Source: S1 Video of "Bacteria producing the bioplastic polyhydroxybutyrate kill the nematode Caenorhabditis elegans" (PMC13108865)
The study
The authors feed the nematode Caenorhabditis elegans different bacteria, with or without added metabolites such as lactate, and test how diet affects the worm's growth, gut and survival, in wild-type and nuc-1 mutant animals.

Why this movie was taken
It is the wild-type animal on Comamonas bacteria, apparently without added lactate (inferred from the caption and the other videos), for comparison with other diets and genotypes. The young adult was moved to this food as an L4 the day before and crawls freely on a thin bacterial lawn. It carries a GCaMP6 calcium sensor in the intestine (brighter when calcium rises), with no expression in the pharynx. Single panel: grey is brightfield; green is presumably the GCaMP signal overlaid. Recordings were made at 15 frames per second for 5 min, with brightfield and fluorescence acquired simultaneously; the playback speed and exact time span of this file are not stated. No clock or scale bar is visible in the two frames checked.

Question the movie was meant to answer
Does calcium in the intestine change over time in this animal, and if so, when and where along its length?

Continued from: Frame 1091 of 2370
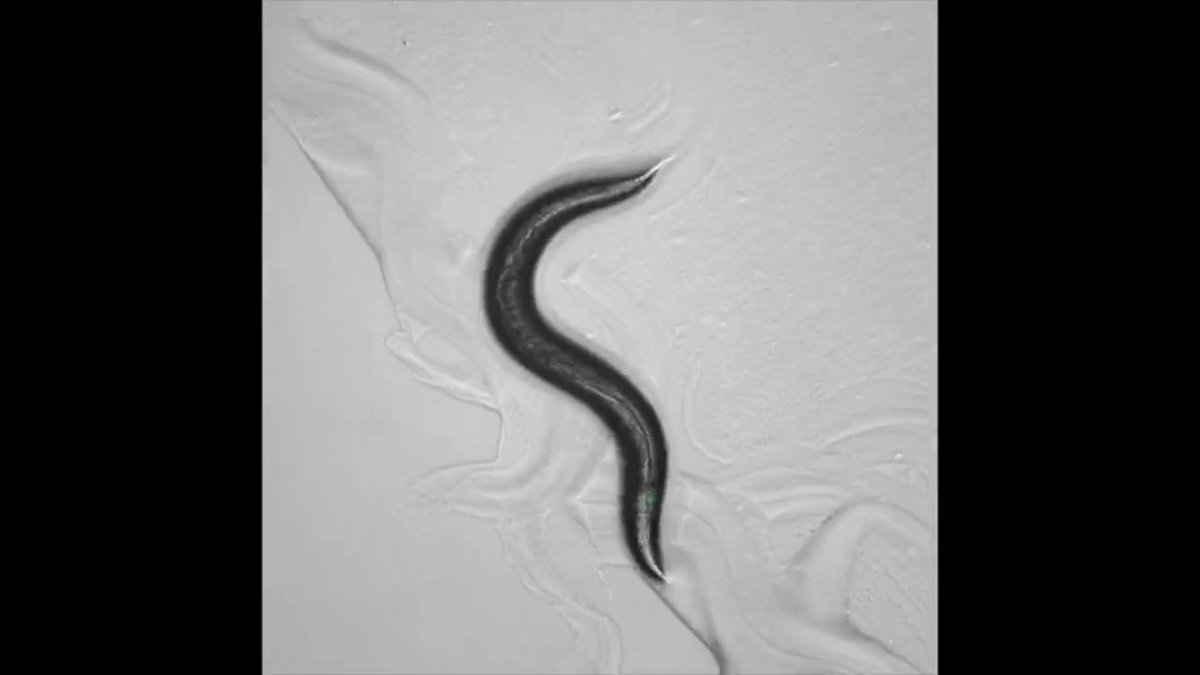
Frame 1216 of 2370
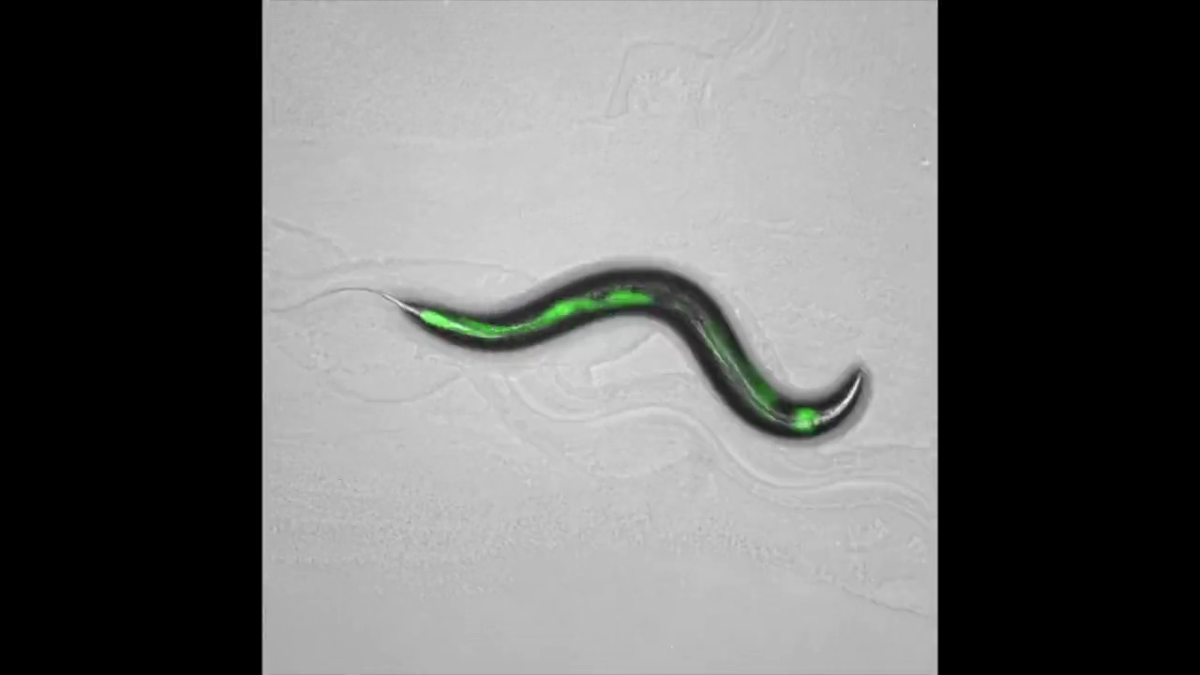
The intestine fires a fourth gut-wide calcium wave, with the tail cells clearly leading. GCaMP6 appears faintly in the rearmost cells and ramps up over about 9 s while the long middle stays dark; it then jumps, fills the posterior half and reaches the anterior gut within about 8 frames, or 1 s. The peak comes about 343 frames, or 46 s, after the third wave's, so the rhythm is holding.

The foremost cells stay lit throughout the tail's long lead and brighten as their dark neighbours join, again without visible spread backward. The slow ramp followed by a sudden sweep suggests that local release must build to a threshold before IP3-receptor release recruits the middle, probably through gap junctions, with the front semi-independent.

The body shortens by about 4-5% just as the sweep begins and re-extends within about 2 s, compatible with posterior contraction driven by protons from the gut. Unlike in the first two waves, the worm keeps crawling forward through it.

Clearance has begun: the anterior gut behind the foremost cells dims most, while those cells and the posterior half remain bright. No expulsion is visible.

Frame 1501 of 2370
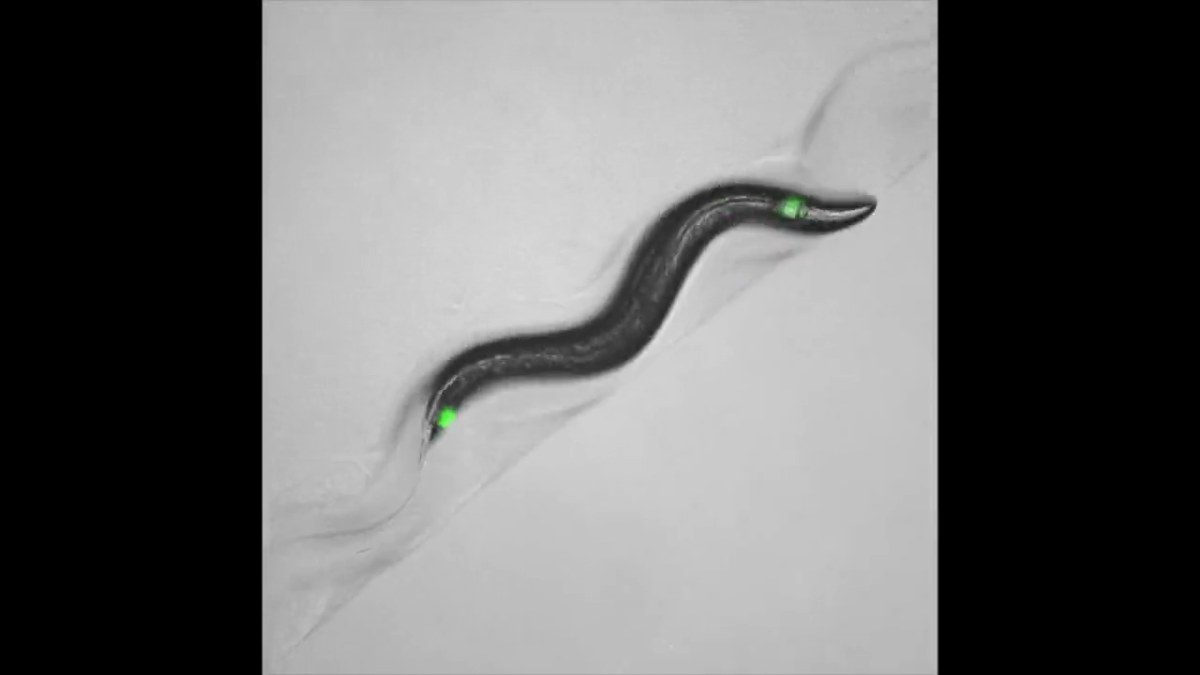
The intestine clears its fourth calcium wave and begins a fifth cycle, with the rearmost cells igniting again while the middle is still dark. Early in the clearance the body shortens a second time, with the head end compressed, as anterior contraction would produce about 3.5 s after the posterior one.

GCaMP6 disappears from all but the tail cells within about 47 frames of the last note. Those cells first dim, then rebound nearly threefold over about 2 s before going dark, the third cycle in a row with such a late rise; probably a local release that fails to spread.

The foremost cells later build gradually from a trace to a clear patch over roughly 85-110 frames, or 11-14 s. This persists through different head bends, favouring a real, slow calcium rise. The tail joins later and also ramps, about tenfold over the last 5 s. With no signal visible between the two ends, the lead-in does not visibly spread backward, and both ends are probably refilling toward their IP3-receptor threshold.

Body wall muscles keep driving the worm along the substrate boundary; no expulsion is visible.

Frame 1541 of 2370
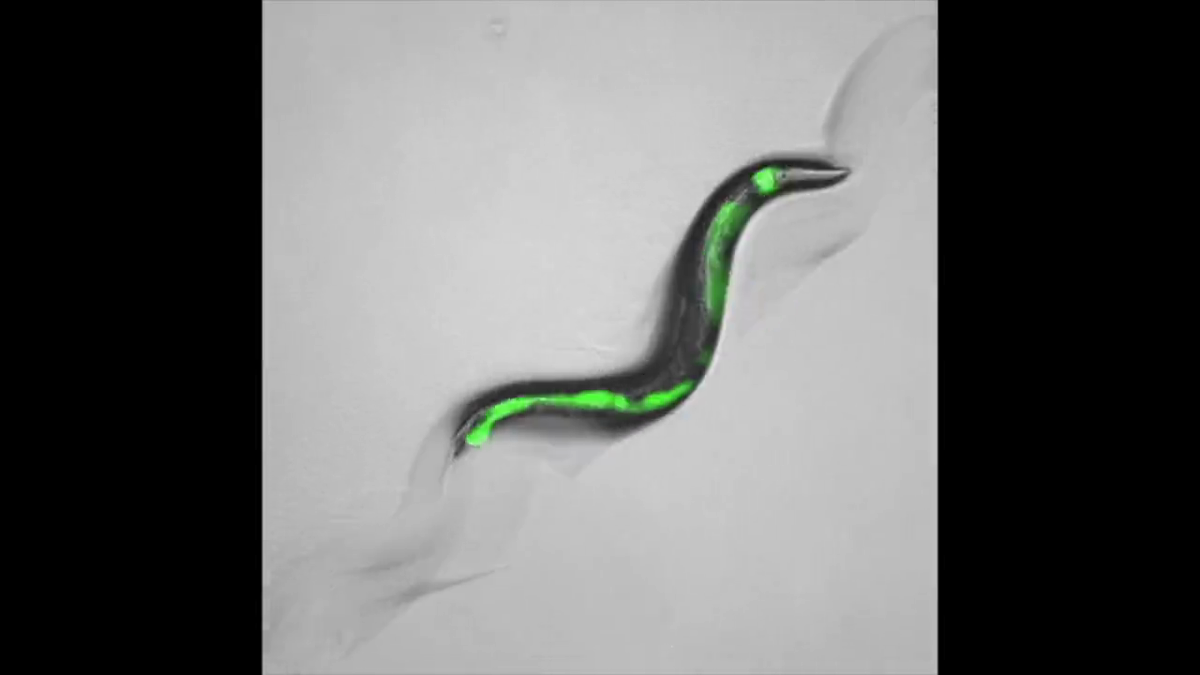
The intestine fires its fifth gut-wide calcium wave, and this time the rise is caught partway. The tail and foremost cells stay lit around a dark middle, completing a tail lead of about 7 s. GCaMP6 then appears in patches in the posterior half and, about 0.5 s later, along most of the tube, brightest at the tail and fading toward midbody, as expected if IP3-receptor release starts posteriorly and recruits neighbours through gap junctions. The anterior gut is dimly lit at that point, beyond a dark midbody gap. Spread may therefore be very fast or hidden by the gonad there, but a second, anterior start is not excluded.

Most of the gut is bright soon after; the anterior gut behind the foremost cells then dims first again. The peak falls about 330 frames, or 44 s, after the fourth wave's, so the rhythm holds.

The body shortens by up to about 5% as the gut fills with calcium, then re-extends. Its timing against the wave matches earlier cycles, so posterior contraction is the best reading, although the single-cycle change is close to the noise from crawling bends. No expulsion is visible.

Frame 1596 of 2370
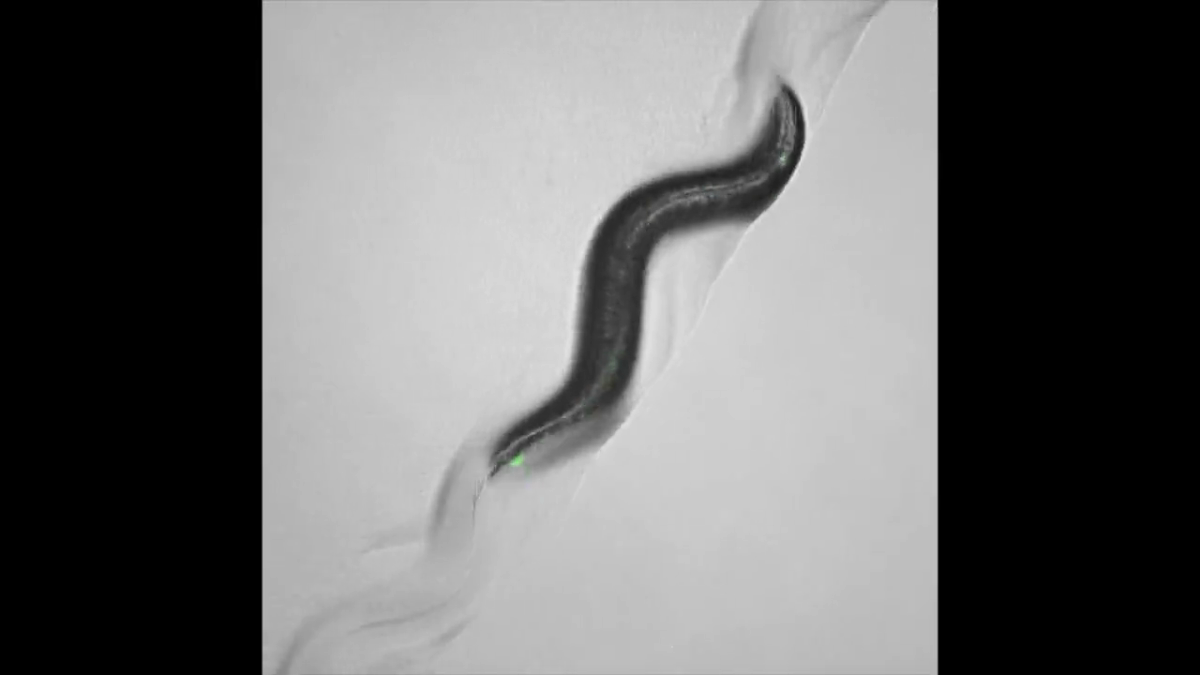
The intestine clears most of its fifth calcium wave, with each region recovering at its own pace. GCaMP6 in the anterior gut behind the foremost cells falls to a trace within 18 frames, about 2.4 s. The posterior midbody breaks into separate patches that take the rest of the interval to fade almost completely. The stretch between these patches and the tail dims sooner, so clearance is not a simple front moving along the tube.

The rearmost cells shrink to a small, still-bright patch, while the foremost cells fade steadily to a faint spot through several head bends. SERCA pumps are probably refilling the ER throughout; regional differences in peak calcium, pumping or sensor expression could explain the uneven decay. There is no tail rebound so far, though those of the previous three waves came late.

The body shortens a second time, about 3 s after the first shortening, with the head end compressed by roughly a tenth. That fits the anterior contraction of the defecation program, which in other studies comes about 2.5 s after the posterior one (PMC9120479). The worm keeps crawling forward along the boundary, and no expulsion is visible.

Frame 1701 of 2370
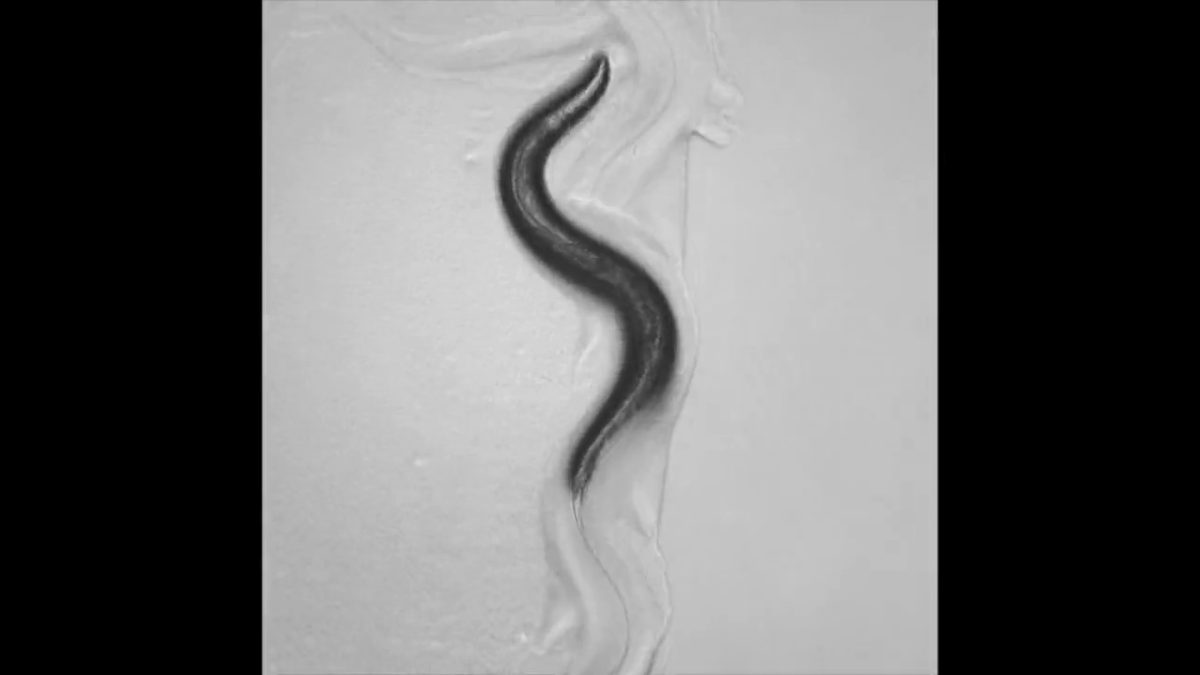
The intestine finishes recovering from its fifth calcium wave and enters a fully quiet phase. GCaMP6 is undetectable in the foremost cells and posterior midbody within 17 frames. The rearmost cells hold a small bright patch slightly longer, then fade to a trace and go dark by about 53 frames, or 7 s. The tail is again last to clear, but with no visible rebound, unlike the three waves before; rebound looks variable rather than a fixed part of recovery.

The whole gut then stays dark for at least another 50 frames, without an anterior lead-in. SERCA pumps have probably brought cytosolic calcium down, while the IP3 receptors recover and the ER refills before the next release. A focus shift early in this period could hide a very weak anterior signal, but the gut remains dark after focus improves.

Body wall muscles maintain forward crawling along the substrate boundary, so locomotion continues independently of gut calcium. No expulsion is visible.

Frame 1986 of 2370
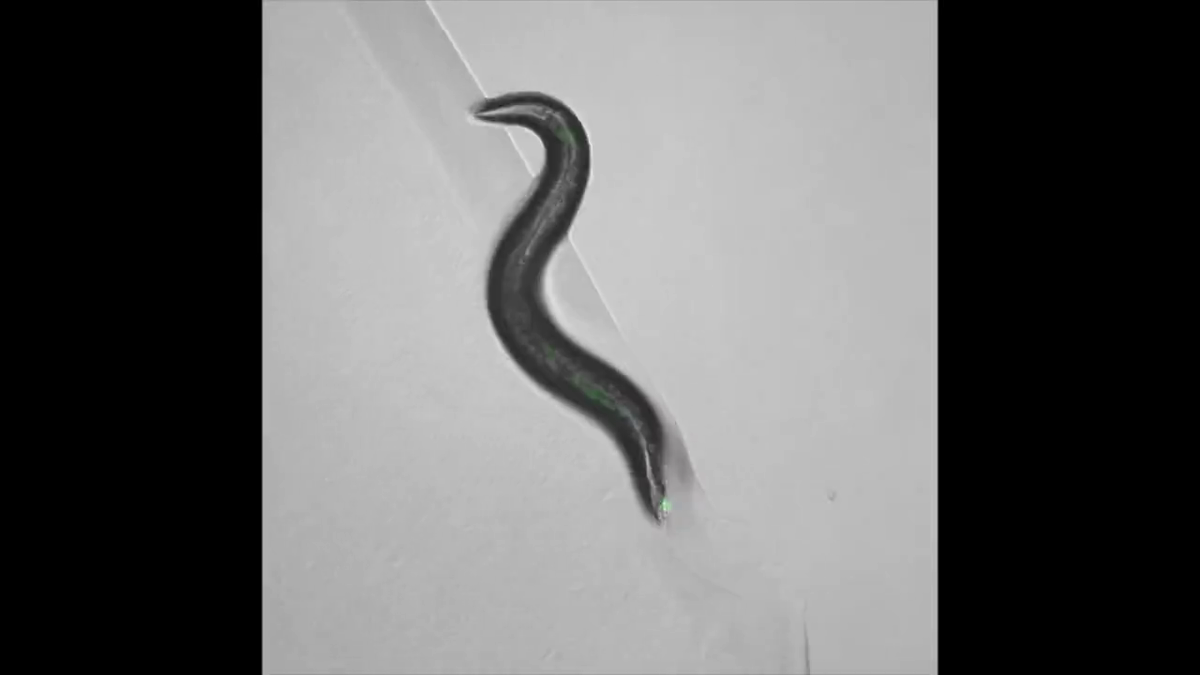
The intestine completes a sixth calcium cycle, again building at both ends before the gut-wide wave, but the tail now waits longer before the middle joins. The foremost cells rise from a trace to a clear patch while the tail is dark, then the rearmost cells ignite. GCaMP6 marks both ends around a dark middle for about 100 frames, or 13-14 s, longer than the roughly 10 s lead in the fourth cycle. Local tail release is therefore not immediately sufficient; downstream cells probably still had to reach their IP3-receptor threshold.

Posterior and anterior halves then light up within about 0.5 s of each other, too close to give a direction this time. The peak comes about 407 frames, or 54 s, after the fifth wave's, the longest interval so far but still a usual one.

The body shortens by about 5% as the wave fills the gut, and again by about 3% some 4 s later, as in earlier cycles. The worm crawls forward past a particle that was already on the substrate, so that is not expelled material.

Within about 50 frames, clearance leaves weak posterior-midbody patches, a small bright tail spot and a faint anterior glow. Forward crawling continues, with the head bent across the boundary.

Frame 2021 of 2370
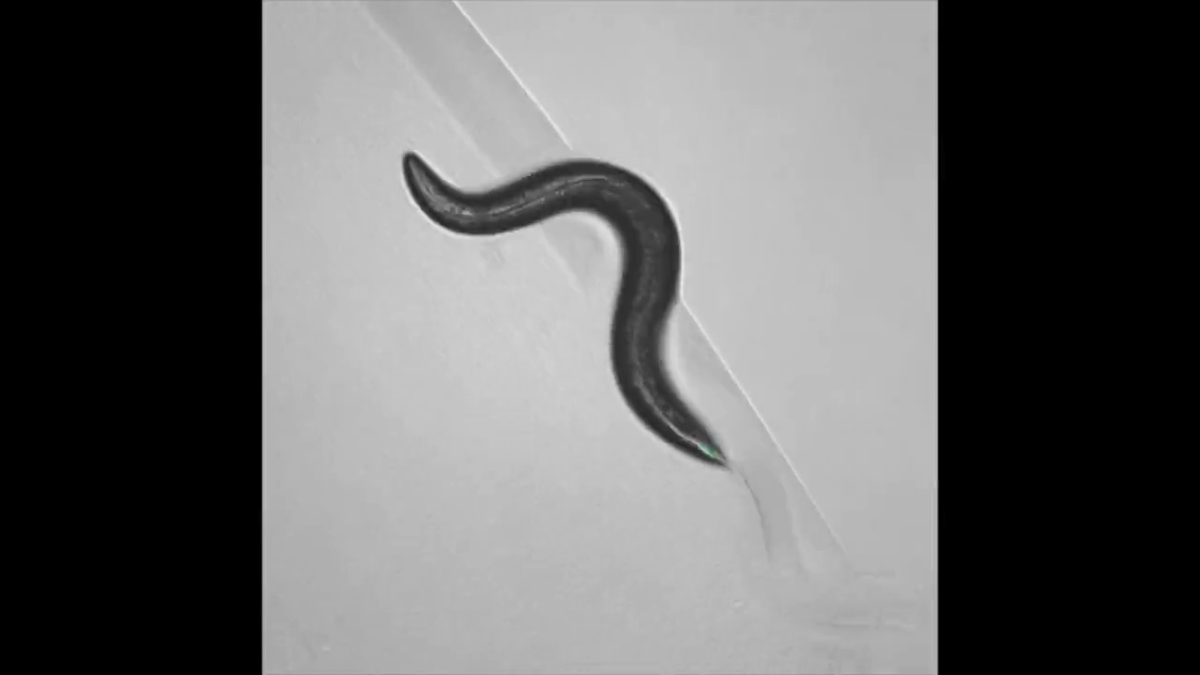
The intestine clears most of its sixth calcium wave, leaving the rearmost cells as the only region still clearly lit, as in earlier cycles. GCaMP6 in the posterior midbody fades to one small patch and is undetectable within about 17 frames, or 2.3 s. The foremost cells keep a faint glow slightly longer before going dark. SERCA pumps are probably drawing down calcium throughout, while the tail lags through a higher peak, slower clearance or stronger sensor expression.

The tail signal does not fall smoothly: it dims, becomes a brighter, longer patch for about a second or less, then weakens again. This is smaller and shorter than the third-wave rebound and coincides with a swing of the tail, so changing orientation could explain it; a small renewed IP3-receptor release is possible but not established.

Body wall muscles keep the worm crawling forward along the boundary, and no contraction or expulsion is evident.

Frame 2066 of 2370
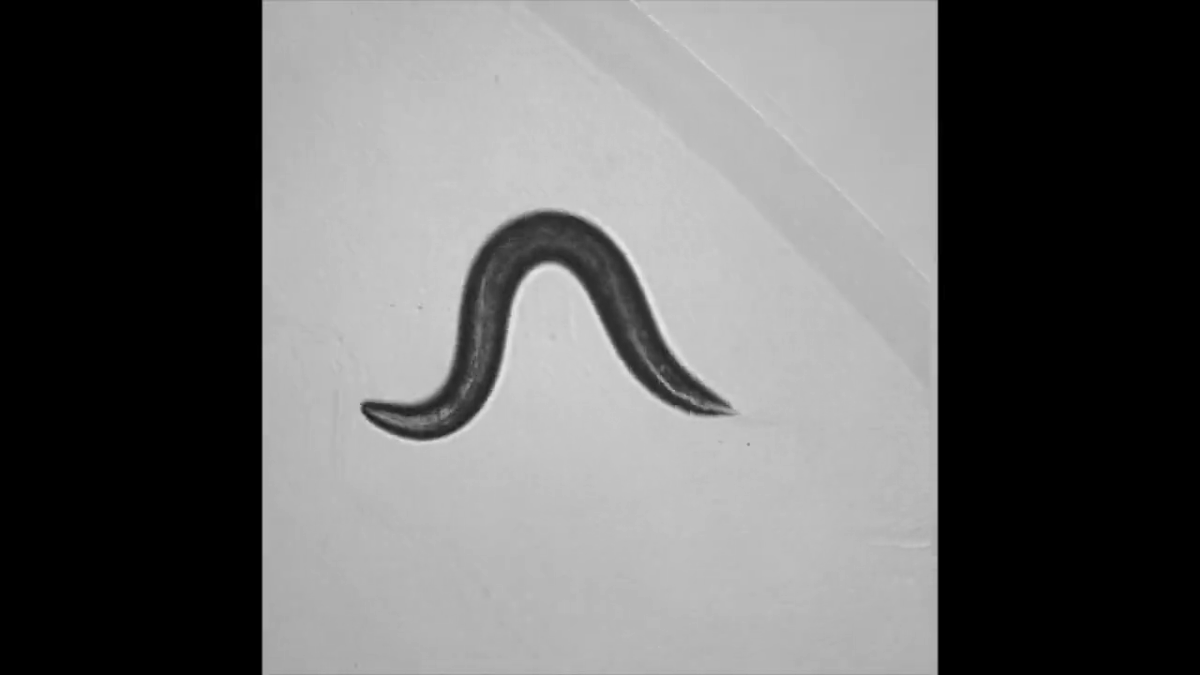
The intestine finishes clearing its sixth calcium wave and enters another fully quiet phase. GCaMP6 in the rearmost cells is undetectable within 8 frames, about 1 s, apart from one faint trace soon after. It then stays off (about 5 s in all) as the tail swings through several bends, so orientation alone is unlikely to hide it. The small tail brightening I noted earlier therefore did not lead to a sustained rebound. The foremost cells are also dark, so no lead-in to a seventh wave is visible. SERCA pumps are probably keeping cytosolic calcium low while the ER refills and the IP3 receptors recover.

The motor system meanwhile steers the worm away from the substrate boundary. Its head swings sharply and the body follows into a deep bend while moving forward. This turn needs no detectable rise in gut calcium. The posterior lumen remains a narrow line, and no expulsion is visible.

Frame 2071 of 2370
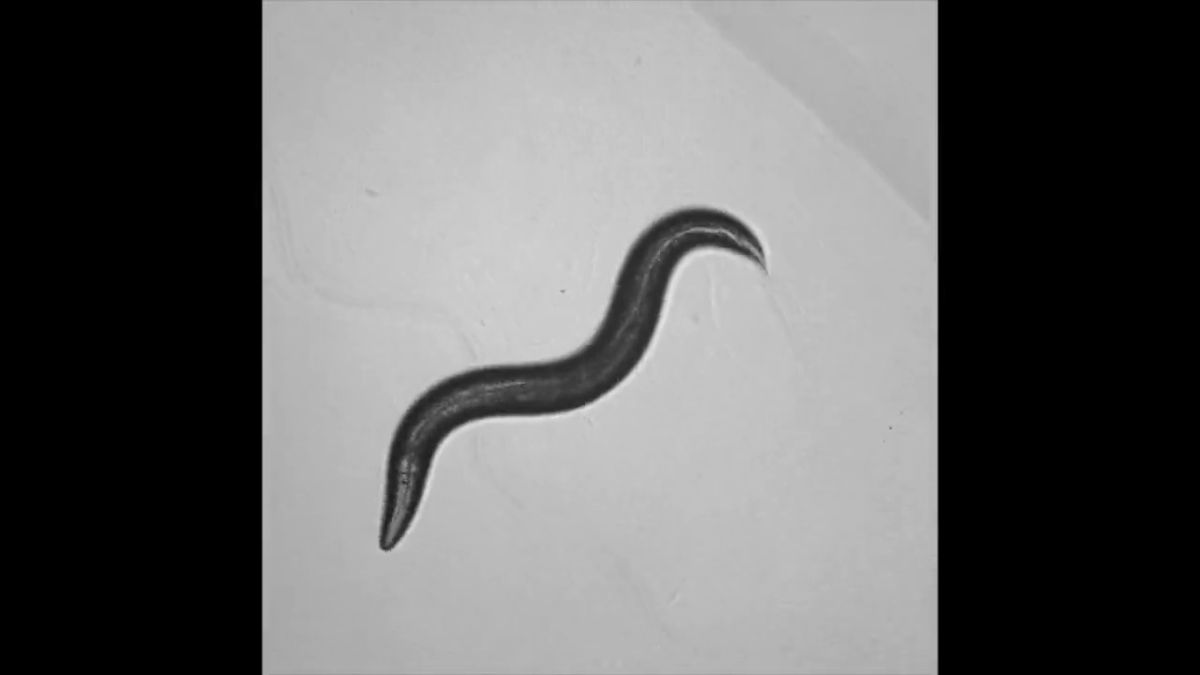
The intestine stays in its quiet phase: GCaMP6 is undetectable at both ends and in the middle, so tail calcium has now been essentially below detection for about 42 frames, or 5-6 s. The foremost cells show no lead-in. The posterior lumen is still a narrow line, with no expulsion.

The motor system carries out the turn. The deep midbody bend ends up near the tail but keeps almost the same place on the substrate, so the body slides forward through its own bend by roughly a third of a body length, with little slip. The head meanwhile swings to start the next bend, pointing further from the boundary. In other studies, B-type cholinergic motor neurons pass such bends backward using proprioceptive feedback, while GABAergic D neurons relax the opposite muscles. That circuit is probably acting here, and this brisk crawling needs no detectable rise in gut calcium.

